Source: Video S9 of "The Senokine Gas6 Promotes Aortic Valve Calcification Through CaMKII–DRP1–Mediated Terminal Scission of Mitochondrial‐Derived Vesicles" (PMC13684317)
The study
The authors culture primary human valvular interstitial cells from non-calcified aortic valves, put them in pro-osteogenic medium, and study the release of mitochondrial-derived vesicles (MDVs) and whether the secreted protein Gas6 and the fission GTPase DRP1 have a part in it. Methods include live imaging of single mitochondria.

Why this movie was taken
It is one of a set filming mitochondria under different treatments. Here the cells are in pro-osteogenic medium, transduced with adenovirus to overexpress Gas6, and treated with Mdivi-1, used as a DRP1 inhibitor; a companion movie shows Gas6 overexpression without the drug. Mitochondria are stained with PKmito Deep Red, shown in cyan; nothing else is labelled. Single panel, time-lapse confocal, one close-up field. The paper describes donut-shaped mitochondria in these cells and calls small buds on them nascent MDVs. One frame every 25 s, 25 frames, clock printed from 0 to 600 s. Scale bar 1 µm.

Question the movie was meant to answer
How do the mitochondrion and any bud on it behave over ten minutes when Gas6 is overexpressed and DRP1 is inhibited?

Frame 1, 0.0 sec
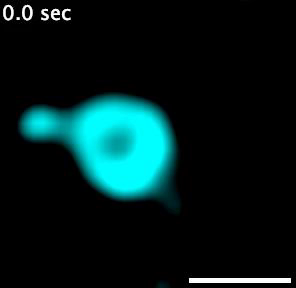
A valvular interstitial cell, pushed toward a bone-like program by its medium, holds this single mitochondrion about 1 µm across. PKmito Deep Red marks the mitochondrial inner membrane, so the dimmer centre enclosed by strong signal fits the donut form the paper describes, a tubule curled and closed on itself or a swollen, hollowed organelle. In other cells, donuts often appear under oxidative or energetic stress.

Mitochondria can shed small membrane pieces as MDVs. A patch of membrane is drawn out, its neck narrows, and scission frees it. DRP1, a GTPase that assembles around constrictions, drives fission and has been implicated in releasing some MDVs. Here Gas6 is overexpressed while Mdivi-1 is meant to block DRP1, so the test is whether a bud can still pinch off. Mdivi-1 also affects respiratory complex I, so any effect need not be DRP1 alone.

At the start, the mitochondrion already carries a rounded bud, roughly 0.35 µm wide, joined by a dimmer but continuous neck. Its stain suggests that it contains inner membrane, and it is probably a nascent MDV stalled or caught before scission; one frame cannot say which. A much fainter, tapering protrusion leaves the opposite side, perhaps a thin tubule or second budding site.

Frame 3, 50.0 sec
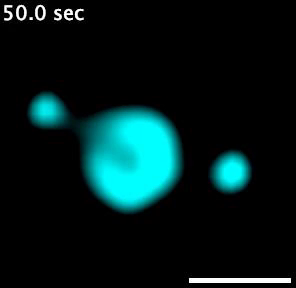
The mitochondrion is thinning its link to the bud without yet releasing it. Within 25 s the neck becomes narrower and much dimmer, and at 50 s a faint bridge remains while the bud keeps its size. The bud also lies about 0.1 µm farther from the mitochondrion, so stretching may narrow the neck, through pulling by motors or squeezing by ER and actin; DRP1 that the drug failed to block is another possibility. A fine tether below the resolution limit also looks dim, so scission cannot be judged from brightness alone.

The donut loses stain on its bud-facing side and now resembles a C, either because the ring is opening or thinning there or because it is tilting out of focus.

A separate stained body, about 0.4 µm wide, appears by 25 s and swings about 0.5 µm around the flank by 50 s, closing its gap only from about 0.35 to 0.25 µm. The opposite protrusion has vanished, and its tip lay only about 0.3 µm from where the body appears, so release from there is possible. Against this, the body is far brighter, and the faint speck earlier seen at the field edge, about 0.8 µm away, has also gone. Arrival from elsewhere is slightly favoured.

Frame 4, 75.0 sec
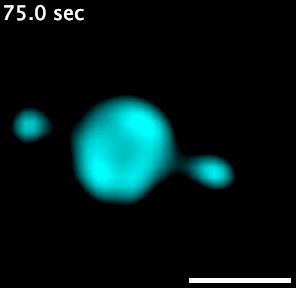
The mitochondrion appears to lose its bud while making contact with the second body on its other side. The bud's bridge is no longer detectable, leaving a gap of about 0.2 µm, and the bud has shifted sideways around the mitochondrion. Its short residual tail and the slight point on the mitochondrion facing it fit a tether that has just snapped or thinned below detection. If this is scission, it happened despite Mdivi-1, most simply through incomplete DRP1 block: in COS-7 cells, pulling draws out mitochondrial tubules but seldom divides them when DRP1 is disabled [PMC10998583]. If the bud returns on the same link, it was not scission.

The other body has moved closer and become teardrop-shaped, and the mitochondrion tapers toward it across a faint bridge. Both surfaces being drawn out suggests a membrane link, perhaps early fusion or a previously invisible tether, so my view that it arrived from elsewhere is now less secure. Blur across a narrow gap could also contribute.

The donut rim looks closed again, favouring tilt over ring opening. All three bodies are dimmer, so focus or bleaching is likelier than local stain loss.

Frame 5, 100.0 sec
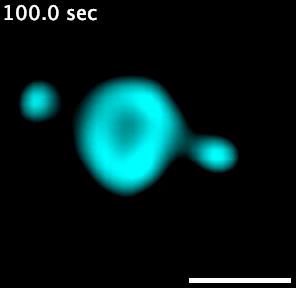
The mitochondrion is strengthening its link to the second body while its original bud stays separate. The bridge to that body is now broader and more strongly stained, and the mitochondrion's flank is drawn into a cone toward it. This favours a membrane connection, perhaps early fusion or a tubule refilling with inner membrane, though better focus could account for part of the gain and matrix continuity is untested.

The first bud has rounded up and lost its residual tail, with no detectable bridge even though stain has recovered in all three bodies. This strengthens the case for scission despite Mdivi-1. Yet the bud has not escaped: all three bodies shifted the same way, and the gap narrowed to about 0.15 µm, so an unresolved tether or shared cytoplasmic motion may hold it nearby.

The ring is closed around a clearer dim centre, supporting an intact donut. The recovery argues against bleaching as the cause of the earlier dimming and favours focus.

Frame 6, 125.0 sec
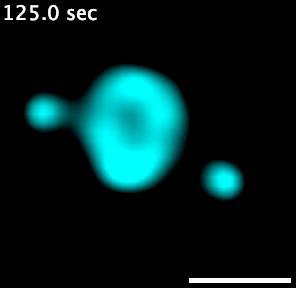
The mitochondrion has swapped partners: its original bud is joined again by a dim, broad neck, while the second body has come away. The flank facing the bud is drawn into a cone and the bud tapers toward it, so a membrane link is likelier than blur across the gap alone. This weakens my reading of scission at 75 to 100 s: the tether probably persisted below detection or out of focus, though true release followed by re-fusion within 50 s remains possible.

On the other side, the cone has relaxed to a smooth curve and the body has rounded up about 0.3 µm away, as expected if a tensed tether broke or thinned below detection. My idea that this link was maturing into stable fusion now looks wrong. It may have been brief contact, like the "kiss-and-run" mitochondrial fusions seen in other cells.

The donut stays closed, so both links change without dismantling it. Under Mdivi-1, loss of a visible neck is therefore not proof of release.

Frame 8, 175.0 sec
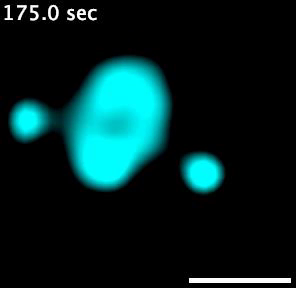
The mitochondrion is holding its bud on a persistent neck rather than releasing or reabsorbing it. The dim bridge is present throughout these 50 s, narrowing slightly by 175 s, while the bud tapers into it. A neck that constricts without completing scission is what DRP1 block would predict, but a naturally slow or stable neck would look the same. The persistence further favours a continuous tether over release and re-fusion.

The donut changes from nearly round to a tilted oval, with its bud-facing rim weak at 150 s and stronger again at 175 s. That reversal fits a ring tilting or flexing better than one opening. Its centre looks shallower, but all three bodies are brighter, so focus may explain this rather than filling.

By 175 s the second body and the mitochondrion's flank each form a small corner facing the other across roughly 0.15–0.2 µm. A hidden tether or renewed contact is possible, making my "kiss-and-run" reading less secure. All three drift together, probably with the surrounding cytoplasm, so co-movement alone does not prove attachment.

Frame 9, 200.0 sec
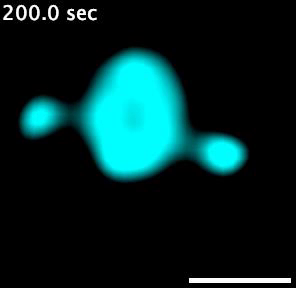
The mitochondrion now holds both bodies on visible necks at once. A broad, dim bridge to the second body has reappeared where the two small corners faced each other at 175 s, with the flank drawn into a cone and the body stretched toward it. Their centres stay about 0.95 µm apart, so the body did not need to move closer to rejoin. This makes a persistent, intermittently visible tether more likely than the repeated "kiss-and-run" contacts I suggested, although a new bridge growing across the gap would look similar. The second body may therefore be another attached bud, but its origin is still open.

The first bud keeps its neck and is pulled into an oblique teardrop, probably by cytoplasmic drag or motors. Neither neck completes scission here, as effective DRP1 block would predict but does not prove.

The donut's dim centre becomes smaller and shallower without the outline shrinking. The ring may be tilting or its hole narrowing; display saturation prevents a firm choice.

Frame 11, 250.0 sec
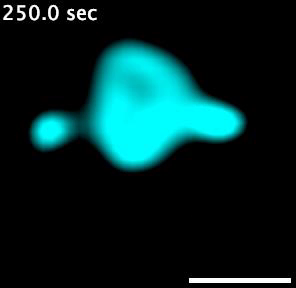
The mitochondrion appears to be taking one of its two attached bodies back into continuity. The neck to the brighter body is still dim at 225 s, but by 250 s it has become a broad, strongly stained stalk, and the two now form one blunt protrusion. The body's tip has drawn inward by less than 0.1 µm, so the neck has widened or filled first, probably with inner membrane flowing in. If scission fails, a bud can relax back like this, as effective DRP1 block would allow. Fusion would look similar if the body had been separate. The body also moved about 0.25 µm, of which roughly 0.15 µm was along the flank and the rest shared with the mitochondrion, so overlap in depth could hide a surviving constriction.

The other body's neck fades at 225 s and returns by 250 s, again without release.

The donut's dim centre is back, wider and off-centre beside a fainter rim. This weakens the idea that the hole was narrowing at 200 s and favours tilt or display saturation.

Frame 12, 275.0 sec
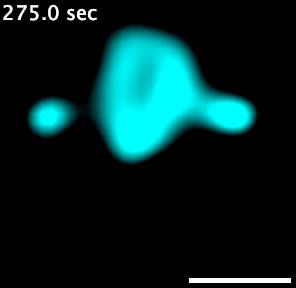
The mitochondrion is not absorbing the brighter body after all: within 25 s their shared stalk re-forms a waist and the body becomes distinct again. The stalk loses stain but stays continuous and broad, and the body's tip moves about 0.1 µm outward, so pulling by a motor or the cytoskeleton may be stretching and thinning it. This corrects my reading at 250 s of lasting return into continuity; a reversible change in the neck, or temporary overlap in depth, fits better. The neighbouring donut rim brightens as the stalk dims, so inner membrane may be shifting back into the ring, but tilt would look similar.

The other body's neck fades almost to nothing, yet its taper still points to the mitochondrion. Earlier recoveries argue against calling this release. Both necks can thin under Mdivi-1, but neither shows clear scission here.

The donut's dim centre lengthens into an oblique slit, as a tilting or stretched ring would show.

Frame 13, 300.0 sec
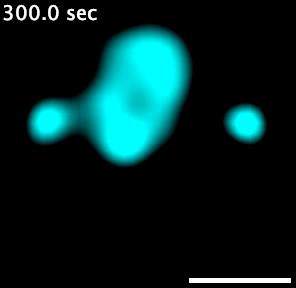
The mitochondrion appears to let go of the brighter body, in the strongest candidate for scission so far. Within 25 s the broad stalk disappears, the drawn-out flank relaxes to a smooth curve, and the body rounds up and shifts about 0.15 µm outward, leaving a gap near 0.45 µm, wider than the 0.3 µm seen at 125 s. Recoil on both sides fits a stretched membrane link giving way, which supports the pulling I suggested at 275 s. If so, scission happened despite Mdivi-1, and residual DRP1 activity is the simplest way, because pulling alone seldom divides mitochondria in cells with disabled DRP1 [PMC10998583]. This body has lost and regained its bridge before, so a fine tether below detection remains possible.

The other body regains a broad, dim neck, with the mitochondrion drawn into a cone toward it, so its fading at 275 s was indeed not release. The two necks therefore behave independently.

The donut's dim centre shortens from a slit to a small spot as the organelle lengthens obliquely, probably by tilting or flexing.

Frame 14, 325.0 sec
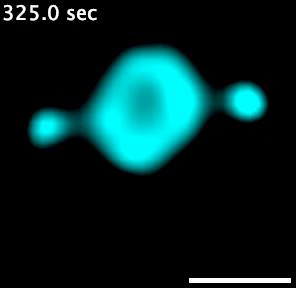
The mitochondrion is linked again to the brighter body, so the strongest candidate for scission, at 300 s, now looks doubtful. Within 25 s a dim, narrow bridge appears where there had been a wide gap. The mitochondrion does most of the closing: its centre moves about 0.1 µm toward the body and its flank advances about 0.3 µm, drawn into a cone, while the body slides about 0.2 µm along the flank without moving inward. A surviving tether that was too fine or out of focus at 300 s fits this best. Release and re-fusion remains possible, and blur may add to so faint a bridge.

The first bud keeps its neck, though it is thinner and dimmer. With a cone toward each body, the mitochondrion resembles a bead pulled from both sides, probably by motors or cytoskeletal drag. Failure to complete either scission would suit effective DRP1 block, without proving it.

The donut rounds up and its dim centre widens, so the hole has persisted; the small spot at 300 s was probably tilt or flexing.

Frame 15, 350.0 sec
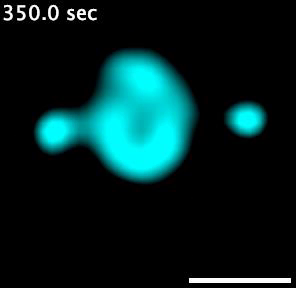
The mitochondrion again loses its visible link to the body that reconnected at 325 s, while its neck to the first bud widens and gains stain. The faint bridge is replaced by a gap of about 0.25 µm, and the mitochondrion's cone shrinks to a slight point. The body slides about 0.15 µm along the flank without moving outward, so flank relaxation opens most of the gap. This link has returned after wider gaps, so a tether below detection or out of focus is more likely than scission, though release cannot be excluded.

The first bud is drawn about 0.1 µm inward and brightens with its neck. Inner membrane may be refilling the stalk, a reversal compatible with DRP1 block, but better focus would look similar.

The donut loses stain along both sides, leaving a strong U-shaped rim and a separate patch opposite, with a dent above the bud's neck. Earlier reversals favour tilt or bending, but local constriction of the ring is possible.

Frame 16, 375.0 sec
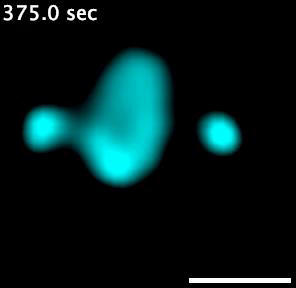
The mitochondrion keeps its first bud on a continuous neck while its own body narrows and leans. The neck dims within 25 s but hardly changes width, so the refilling I suggested at 350 s did not continue.

The second body still has no visible bridge, yet it moves about 0.3 µm, mostly inward, as the mitochondrion's facing flank retreats by about 0.25 µm, leaving the gap near 0.25 µm. A fine tether could make it follow. Shared cytoplasmic drift explains less, because the first bud moves only about 0.1 µm, but local flow or independent motor transport remains possible. Scission is therefore still unproven for this body.

The donut's U-shaped rim gives way to one strong patch at one end, with the rest dimmer and the hole now a vague oblique depression. Both small bodies stay bright, which argues against bleaching or a whole-field focus change. The ring has probably tilted or twisted partly out of focus; redistribution of inner membrane or local loss of stain would look similar.

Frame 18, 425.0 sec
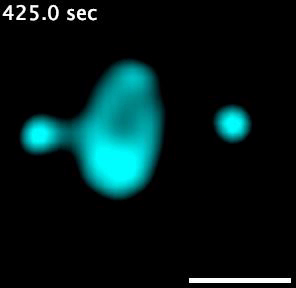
The mitochondrion keeps its first bud on a continuous, slightly narrower neck, while the second body moves to its widest separation so far. That body slides about 0.25 µm along the flank by 400 s, then swings back and outward by 425 s, opening a gap near 0.5 µm. It is round, and the flank facing it is smooth and without a cone, so neither surface looks pulled. Its reversals weaken the idea at 375 s that it follows on a tether; free jiggling or short motor runs now fit as well. Scission has become more plausible, but this body reconnected after a 0.45 µm gap at 300 s. The first bud still has not been released, as effective DRP1 block would allow.

The donut's hole is clear again at 400 s, so its loss at 375 s was probably tilt or twist. Yet the donut's mean stain stays about 15% below its 350 s level through both frames, while the bud dims less and remains brightly stained. The dimming therefore outlasts the tilt, and a shift of the ring alone out of focus or real loss of dye, as when membrane potential falls, would explain it better. By 425 s the organelle narrows and the strong patch at one end enlarges: inner membrane may be gathering there, or that part of the ring is seen edge-on.

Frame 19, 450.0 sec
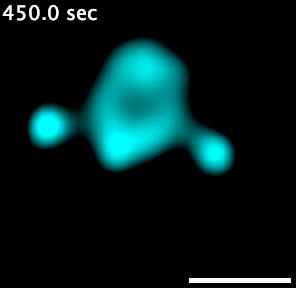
The mitochondrion regains a visible link to the second body, so the scission I called more plausible at 425 s is again in doubt. Within 25 s the 0.5 µm gap is replaced by a broad, dim bridge, with the flank drawn into a cone and the body stretched toward it. The two shift in opposing directions along the flank, so shared drift cannot explain the approach. A surviving fine tether that shortened and widened fits the repeated returns. Yet both surfaces looked relaxed at 425 s, so true separation followed by re-fusion is a serious alternative, and this stain cannot separate them.

The first bud's neck dims and narrows as the mitochondrion moves slightly away, probably stretching it, but a faint bridge remains. Neither body is shown to be released, as effective DRP1 block would allow.

The donut broadens, its hole widens crosswise, and the strong end patch shrinks while the opposite rim brightens. This weakens the idea that inner membrane was gathering at one end and favours tilt or flexing.

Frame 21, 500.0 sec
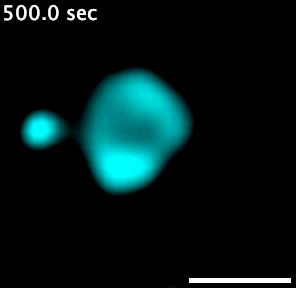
The mitochondrion probably loses the second body in two steps, while the first bud stays attached. By 475 s their broad bridge thins almost to nothing, the flank's cone shrinks and the body rounds up. By 500 s the body is gone and the facing flank is smooth. Final release followed by motor transport would mean scission despite Mdivi-1; movement out of focus, even on a surviving tether, would look the same. A barely visible trace at the field edge lies almost where the faint speck was at 0 s, so it may be a resident neighbour rather than the body leaving. Re-fusion is less likely: the organelle is no larger, its total stain falls by about a fifth when an absorbed body should add to it, and its strong end patch was already there at 475 s, though overlap in depth could hide the body.

The mitochondrion shifts about 0.3 µm along its length while the first bud barely moves, probably stretching the neck into a thin, faint tether. The donut's hole persists, moving off-centre as the opposite rim dims, which again favours tilt.

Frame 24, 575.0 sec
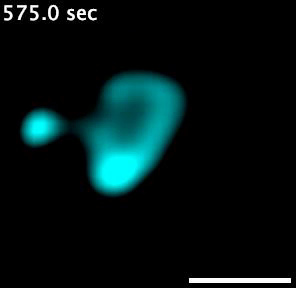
The mitochondrion keeps its first bud attached as its own body reshapes around the neck. The link fades almost to nothing at 525 s, when the bud swings about 0.15 µm along the flank and stretches toward it. By 550 s the bud has swung back and rounded up, and the neck is broader and visible again. By 575 s the flank on one side of the neck has retreated by about 0.2 µm, yet the membrane at its base stays drawn out in a long cone. That fits a continuous tether holding membrane in place under tension. Repeated thinning without release is what DRP1 block would predict, though a naturally stable neck would look the same.

The second body does not return for 75 s, its first disappearance from view since 25 s, which strengthens the case that it left, by scission or out of focus.

The donut's hole now reaches toward a weak bud-facing rim, as at 50 s, probably tilt. Between 550 and 575 s the organelle also loses about a quarter of its total stain, so part of the ring may have moved out of focus or lost dye. The strong end patch persists through these shape changes, so tilt alone explains it less well; locally dense inner membrane, or the second body overlapping it, remains possible.

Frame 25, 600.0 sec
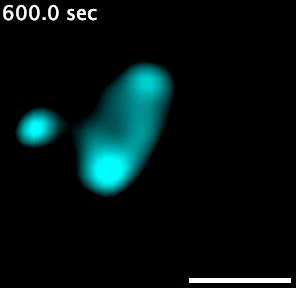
The mitochondrion ends the movie with its first bud still close by, on a link that has thinned almost to nothing. The bud keeps a short tail aimed at a blunt corner of the flank, and the dark interval between them is only about 0.1 µm. Because this neck has recovered from similar fading, a stretched tether is likelier than scission.

The organelle narrows and lengthens obliquely, its hole becoming a vague depression beside a very weak bud-facing rim. A second, weaker patch appears at the opposite end. A ring turning edge-on would concentrate stain at both ends, so tilt may explain more of the persistent patch than I allowed at 575 s. Yet total stain falls again, to less than half of its level at 325 s, so tilt within the focal plane is not the whole account; bending, partial opening, loss from focus or loss of dye remain possible.

Across ten minutes, the first bud's neck repeatedly thins without proven release, as DRP1 block would predict. The second body stays absent, so its scission is possible but unproven. One mitochondrion cannot separate Mdivi-1's effect from a naturally stable neck.

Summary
The mitochondrion begins as a closed donut about 1 µm across, carrying a bud on a stained neck (0 s). A neck like this can narrow to scission, with DRP1 one possible cutter, or relax.

Here, the first bud's neck repeatedly thins and recovers. It disappears from view at 75–100 s but is back at 125 s, nearly fades at 275 s and 525 s, recovers each time, and is barely detectable at 600 s. The bud is neither absorbed nor clearly released. The neck tends to be fainter when the mitochondrion lies farther from the bud and shows no steady trend with time, so stretching explains its thinning at least as well as active constriction.

A second stained body of unknown origin appears by 25 s. It links visibly to the mitochondrion at 75–100, 200–275, 325 and 450 s, and very faintly at 475 s, separating in between, and is gone by 500 s. These returns undermined my successive calls of scission, fusion and "kiss-and-run". A fine persistent tether or true release and re-fusion could explain them.

All three bodies brighten together until about 250 s, probably through focus. From 375 s the donut alone stays dimmer. By 600 s its projected area has fallen from about 1.1 to 0.65 µm² and it is a narrow body about 1.4 µm long, with stain concentrated at both ends. Tilt partly out of the focal plane, bending, opening or loss of dye could each contribute.

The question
Partly answered. The mitochondrion stays mobile and flexible, and its first bud remains beside it for ten minutes, mostly on a visible neck. Thinning therefore continues with Mdivi-1 present, without proven release of this bud. Effective DRP1 block would predict this, but a naturally slow or stable neck would look the same. Whether Mdivi-1 blocks mammalian DRP1 at all is disputed, and it also inhibits complex I [PMC6620241].

The second body's disappearance at 500 s could be scission or loss from focus. The companion movie, Gas6 overexpression without the drug, shows a small vesicle separated from its mitochondrion by a dark gap for about four frames (350–425 s), still close beside it. The second body here shows equal or wider gaps over the same 350–425 s and then reconnects. In the paper's control movie a bud likewise separates at 75–100 s, is linked again at 125 s and is gone by 150 s. A few frames of dark gap therefore do not define release. One mitochondrion per condition cannot show that Mdivi-1 prevented release or what Gas6 contributed.

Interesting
1. The first bud stays within about 0.2 µm of its starting place, while the mitochondrion's centre wanders up to nearly 0.6 µm. Yet from frame to frame the bud moves almost as far (mean about 0.10 against 0.12 µm), so it is confined rather than fixed. Microtubules, actin or ER may hold it. Moderate confidence in the confinement, low in the cause; label these structures and depolymerise microtubules or actin separately.

2. The second body repeatedly regains a link. Blur alone is an unlikely cause, because at 175 s it shows no bridge across a narrower gap than the one the first bud bridges at 50 or 575 s. A sub-resolution tether or transient fusion could explain it. High confidence in the changing link, low in mechanism; use super-resolution volume imaging with an outer-membrane marker, and photoactivate a matrix protein to test continuity.

3. The bud stays strongly stained while the donut loses about a quarter of its mean signal between 350 and 600 s. PKmito uptake depends on membrane potential [PMC8161535], so the bud may keep polarised, cristae-rich membrane while the ring depolarises. Low confidence, because focus, tilt and saturation confound it; image unsaturated volumes with a potential sensor and a potential-independent inner-membrane protein.

4. The bud looks about 0.35 µm wide, whereas MDVs described for osteoblast donuts are 70–100 nm [PMC11371665]. Blur enlarges small objects here, but the bud may be a larger mitochondrial fragment rather than a classical MDV. Low confidence; electron microscopy of the same bud would decide.

